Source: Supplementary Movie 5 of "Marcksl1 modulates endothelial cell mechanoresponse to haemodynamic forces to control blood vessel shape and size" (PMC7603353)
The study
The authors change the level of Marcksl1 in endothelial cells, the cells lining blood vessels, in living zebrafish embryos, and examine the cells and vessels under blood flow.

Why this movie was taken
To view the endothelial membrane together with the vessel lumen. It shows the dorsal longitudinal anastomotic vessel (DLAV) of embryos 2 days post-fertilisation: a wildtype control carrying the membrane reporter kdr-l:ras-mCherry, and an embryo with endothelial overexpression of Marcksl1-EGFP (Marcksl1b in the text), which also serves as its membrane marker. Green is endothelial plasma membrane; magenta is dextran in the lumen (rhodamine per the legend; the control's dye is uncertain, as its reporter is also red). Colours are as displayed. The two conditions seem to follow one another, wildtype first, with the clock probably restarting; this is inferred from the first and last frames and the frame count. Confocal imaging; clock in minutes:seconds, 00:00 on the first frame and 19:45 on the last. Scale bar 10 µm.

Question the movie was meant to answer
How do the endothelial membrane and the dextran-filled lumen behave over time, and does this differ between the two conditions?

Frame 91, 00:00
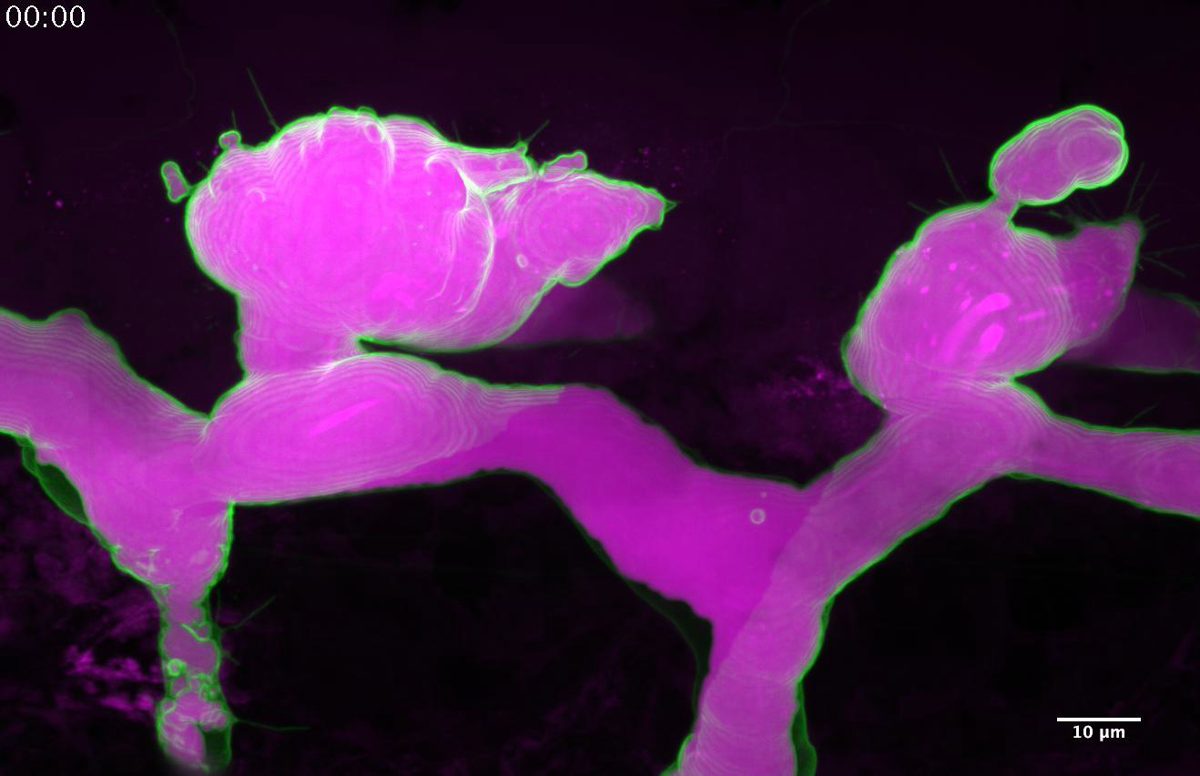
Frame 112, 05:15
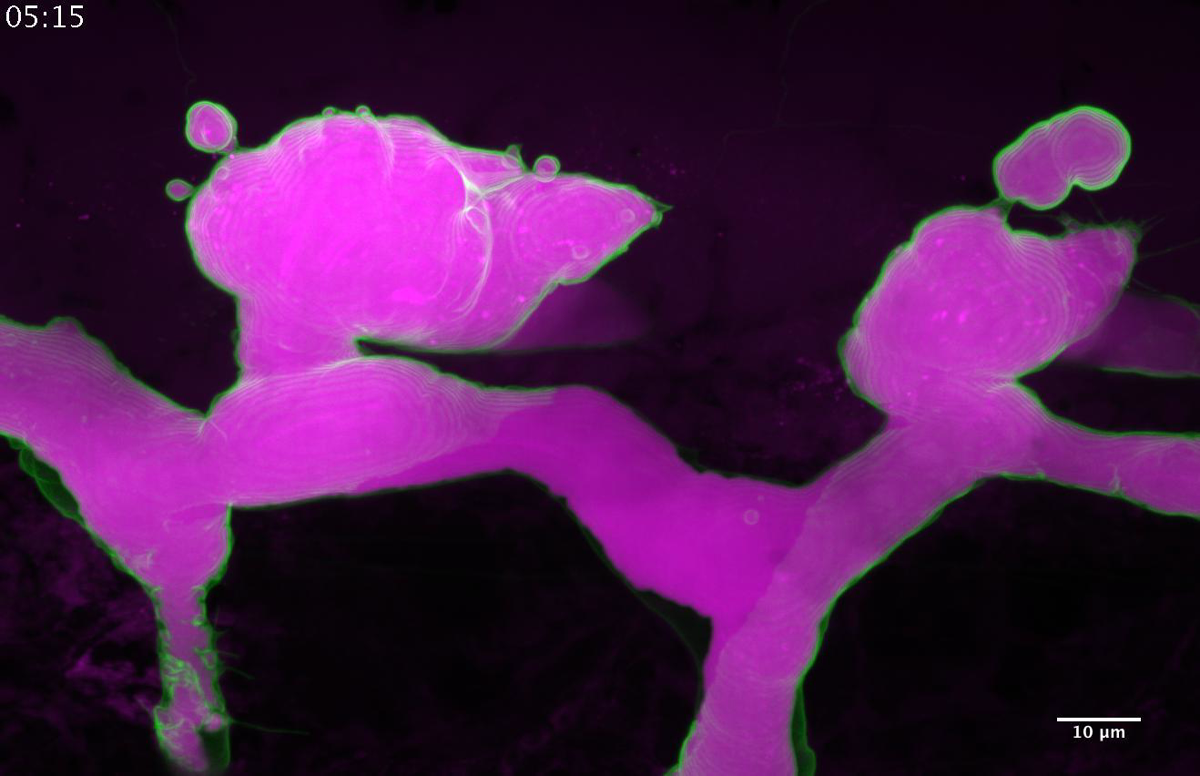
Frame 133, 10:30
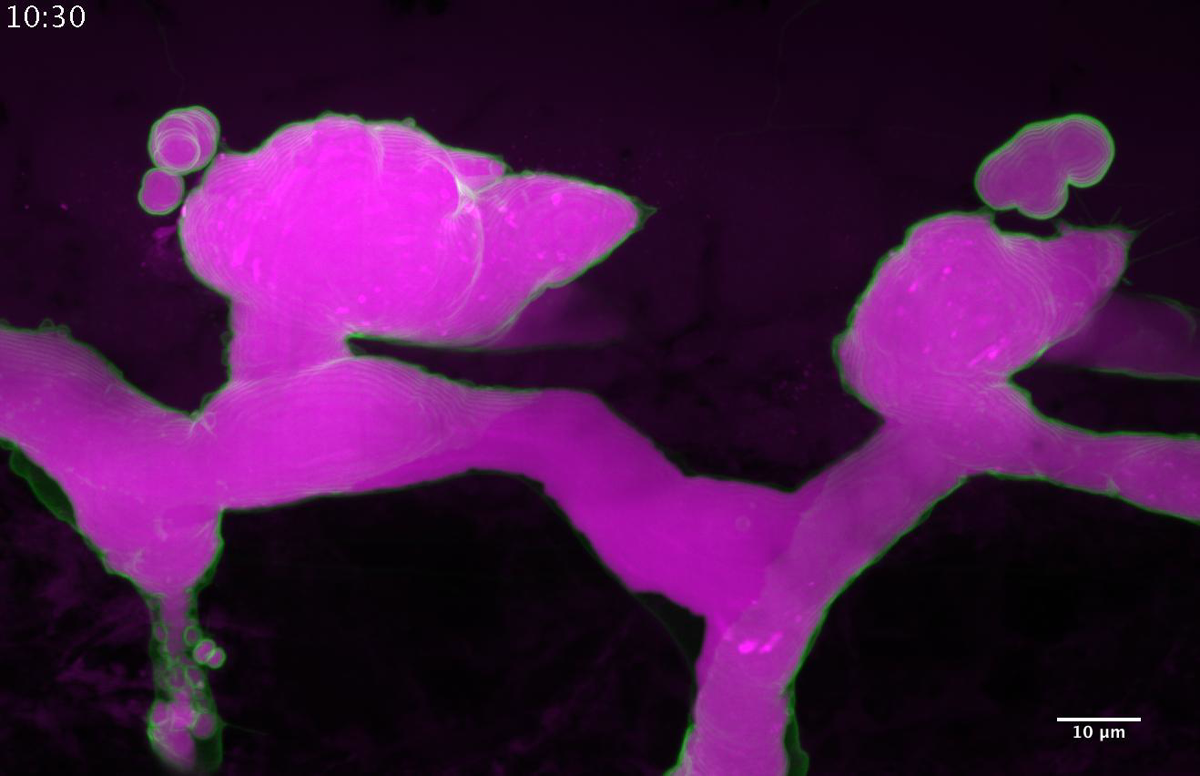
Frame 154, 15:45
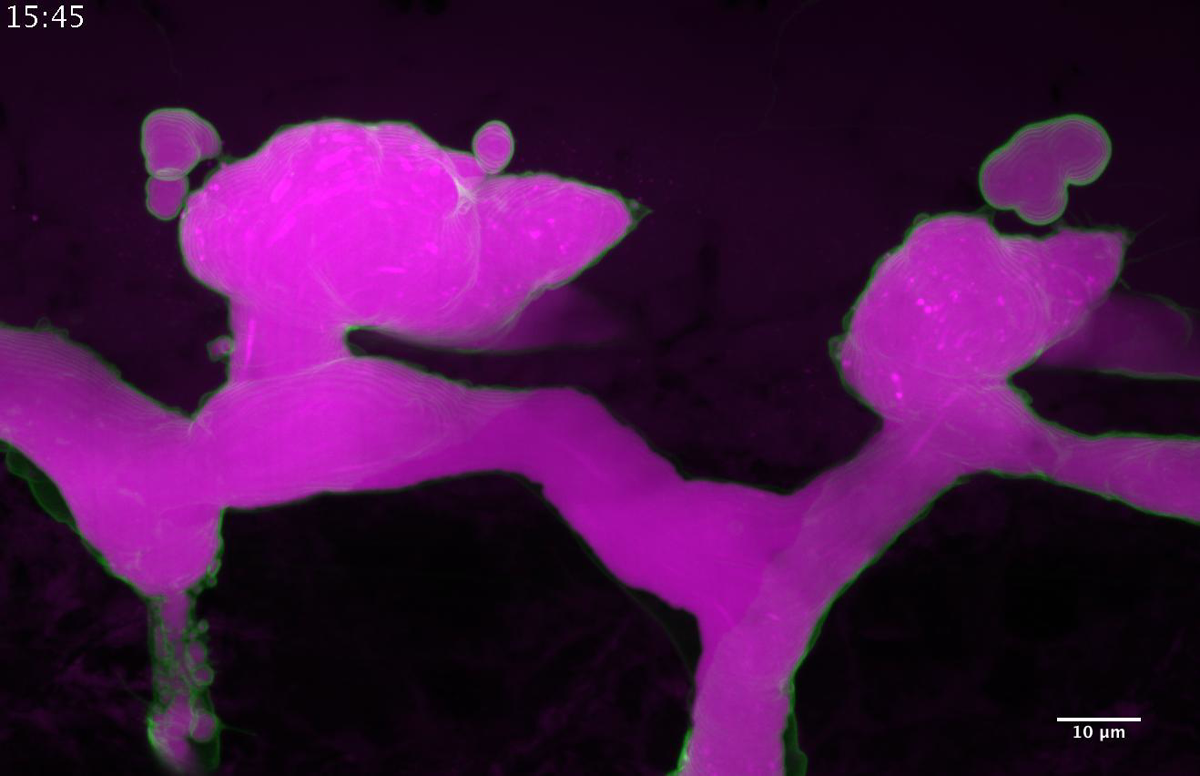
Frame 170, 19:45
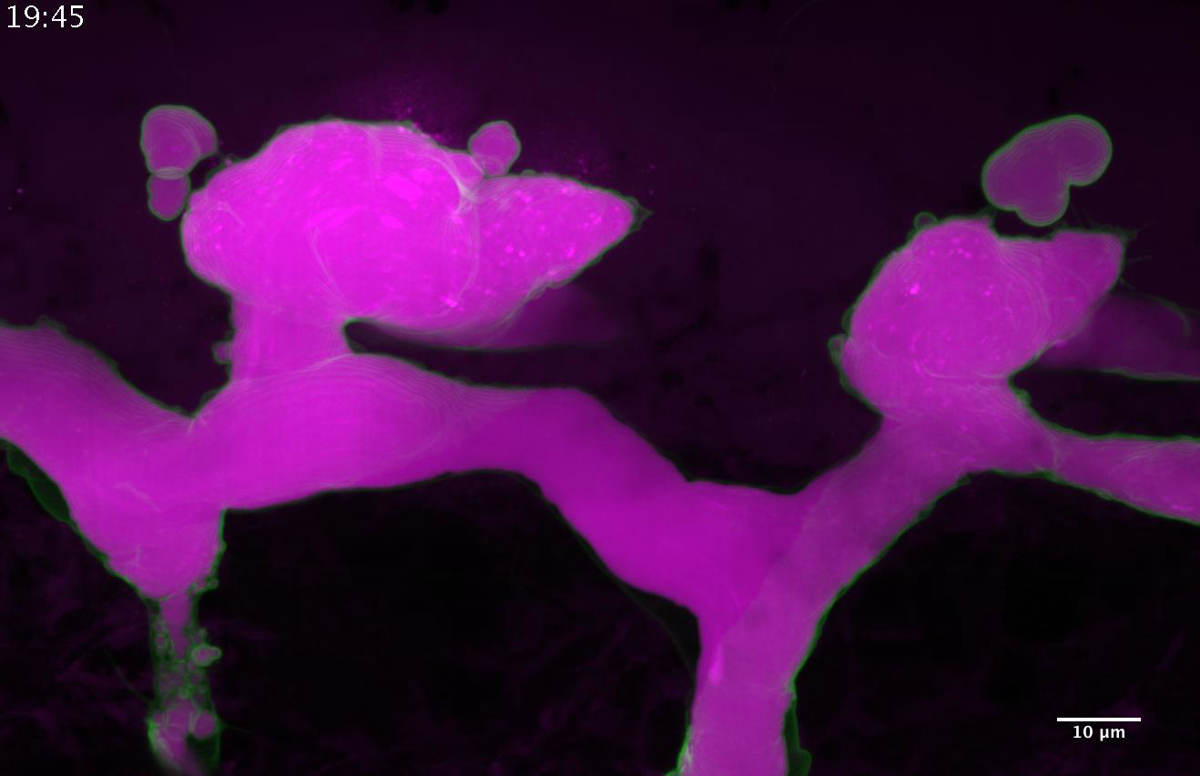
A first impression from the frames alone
Bulb may become a sealed plasma compartment that still changes shape. Frames: from about 05:00 no dextran bridge joins bulb and sac. The bulb stays filled, dims relative to the sac, and between about 06:45 and 10:15 goes from bean-shaped to three-lobed. Inference: it is pinched off or held by a collapsed stalk, so its dye bleaches without replacement. Shape change after isolation would point to the bulb's own cortex rather than blood pressure, and full scission would release a giant plasma-filled vesicle.

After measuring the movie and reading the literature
Stalked plasma-filled bleb seals off, then reshapes
In one zebrafish embryo overexpressing Marcksl1, one large plasma-filled bleb stayed tethered to its vessel while the dye-filled channel in its stalk shrank below detection, and over about the next five minutes it changed from bean-shaped to three-lobed at nearly constant estimated volume.

Three tests that would settle this case cannot be run on the file: dye refill after bleaching, a resolved view of the neck, and actin imaging in this bulb. The claim rests on 1 clear bulb in 1 embryo; a second candidate came out inconclusive, and the 3 other movies opened carry no dextran.

When Marcksl1 is overexpressed, blood pressure pushes both membranes of an endothelial cell outward, so these basal blebs contain plasma. At the start of the Marcksl1 half, the right-hand bulb is joined to its sac by a dextran-filled stalk, and constriction rings sweep along it toward the stalk. Between frames 99 and 105 the dextran bridge falls from 118 to 23 counts. It flickers at 109-110, reaches the floor at 112-113 (about 05:15-05:30) and stays low to frame 170. The green stalk persists, so the bulb is tethered, not released. A synthetic-neck test shows that a channel of about 100-150 nm would escape detection, so 'sealed' means sealed at this resolution.

The first reader leaned on dimming. The bulb does dim, from 143 to 75 counts, but it was already fading at 0.030 per min while the stalk was open, against 0.033-0.038 later. Dimming therefore fits isolation but does not prove it.

Volume is better evidence. After closure the estimate varies by 1.6% over frames 111-132 and 0.8% thereafter, with a slow 3% rise. In the first period the outline goes from bean-shaped to three-lobed: misfit between frames 114 and 133 is 0.133, against 0.042 over an equal late interval, though 0.067 in between. Solidity falls, whereas passive relaxation should round the bulb. Local cortical contraction and yielding is the likeliest cause, but that is inferred.

Other movies support only the shape part. One Movie 4 bulb on a long thread keeps constricting for 105 minutes with actin at its base, but it shrinks. In Movie 7 myosin fills one thin stalk.

The paper reports changing shape, secondary and persistent blebs and myosin at the base, draws an open neck, and in the passages read does not discuss closure. An inverse-bleb model mentions pinching into closed vacuoles as lacking clear evidence. What is left as new is the loss of the luminal connection in one bleb, followed by reshaping at near-constant volume. I regard functional isolation of this bulb as likely, its cause as untested, and scission as unsupported.

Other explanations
1. Open but very thin neck (under about 150 nm): not excluded; near-constant volume argues against substantial flow. About 35% for some residual channel; compatible with functional isolation.
2. Stalk open outside the projected planes: about 5%. The projection showed the open stalk earlier and the membrane neck stays in view.
3. Bleaching with restricted exchange through an open stalk: true for frames 91-100 (0.030 per min). It defeats the dye argument on its own, but not the bridge or volume evidence.
4. Shape imposed from outside (sac motion, contact): about 20%. Translation was removed by centroid alignment; rotation was not. A new inward notch and third lobe are hard to get by pushing.
5. Passive relaxation: should round the bulb, yet solidity fell. About 10%.
6. Residual pressure transmission through an undetected channel: possible, and not separable from cortex-driven change without actin imaging. About 15%.
7. Photodamage or general quieting as the cause of later stillness: possible, though a new bleb inflates elsewhere at frames 149-157.

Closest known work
Nearest opened: PMC7603353 (source). Same blebs, changing shape, secondary blebs from uneven cortical actin, persistence, myosin at the base. Left as new: loss of the luminal connection in one bleb and shape change at near-constant volume afterwards.

PMC9944300 (opened for passages): inverse-bleb model of endothelial giant vacuoles. It raises F-actin pinching of pores to form completely closed-off vacuoles and says no clear-cut evidence of such phenomena was in the literature. Differs: another tissue, a model.

PMC10110397 (opened for passages): kugeln, transient abluminal endothelial cysts on cerebral vessels, described as not flow-driven and without cytoplasm. Differs in vessel bed and flow dependence. The original kugel paper PMC6680135 was not available.

PMC5133614 (abstract only): vesicle release linked to blebbing in melanocytes; actual release, cell-derived contents.

PMC6391022 (abstract only): zebrafish germ-cell blebs inflate by redistributing fluid at constant cell volume; whole cell rather than an isolated plasma compartment.

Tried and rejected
A first fixed-threshold segmentation merged bulb and sac before frame 107 and gave a false flat dye plateau of about 166; replaced by a watershed split and half-maximum threshold. Dye decay as proof of closure: rejected, since a nearly equal rate occurs with the stalk open and a two-phase fit gave little change of slope at its 4.3 min breakpoint. Total dextran rises between frames 100 and 107 but depends on where the neck is cut, so it is only suggestive of inflow. Left bulb as a second sealing: the bridge measure stays at 26-62 counts from frame 116 on, partly from neighbouring haze, so it came out inconclusive and does not support closure. Extravascular magenta as a bleach standard: too dim and noisy. Wildtype sprout region: signal wandered from 28 to 60, so weak as a control. Constant volume as a general property: Movie 4's bulb shrinks. Scission: rejected, the tether is visible to the end.

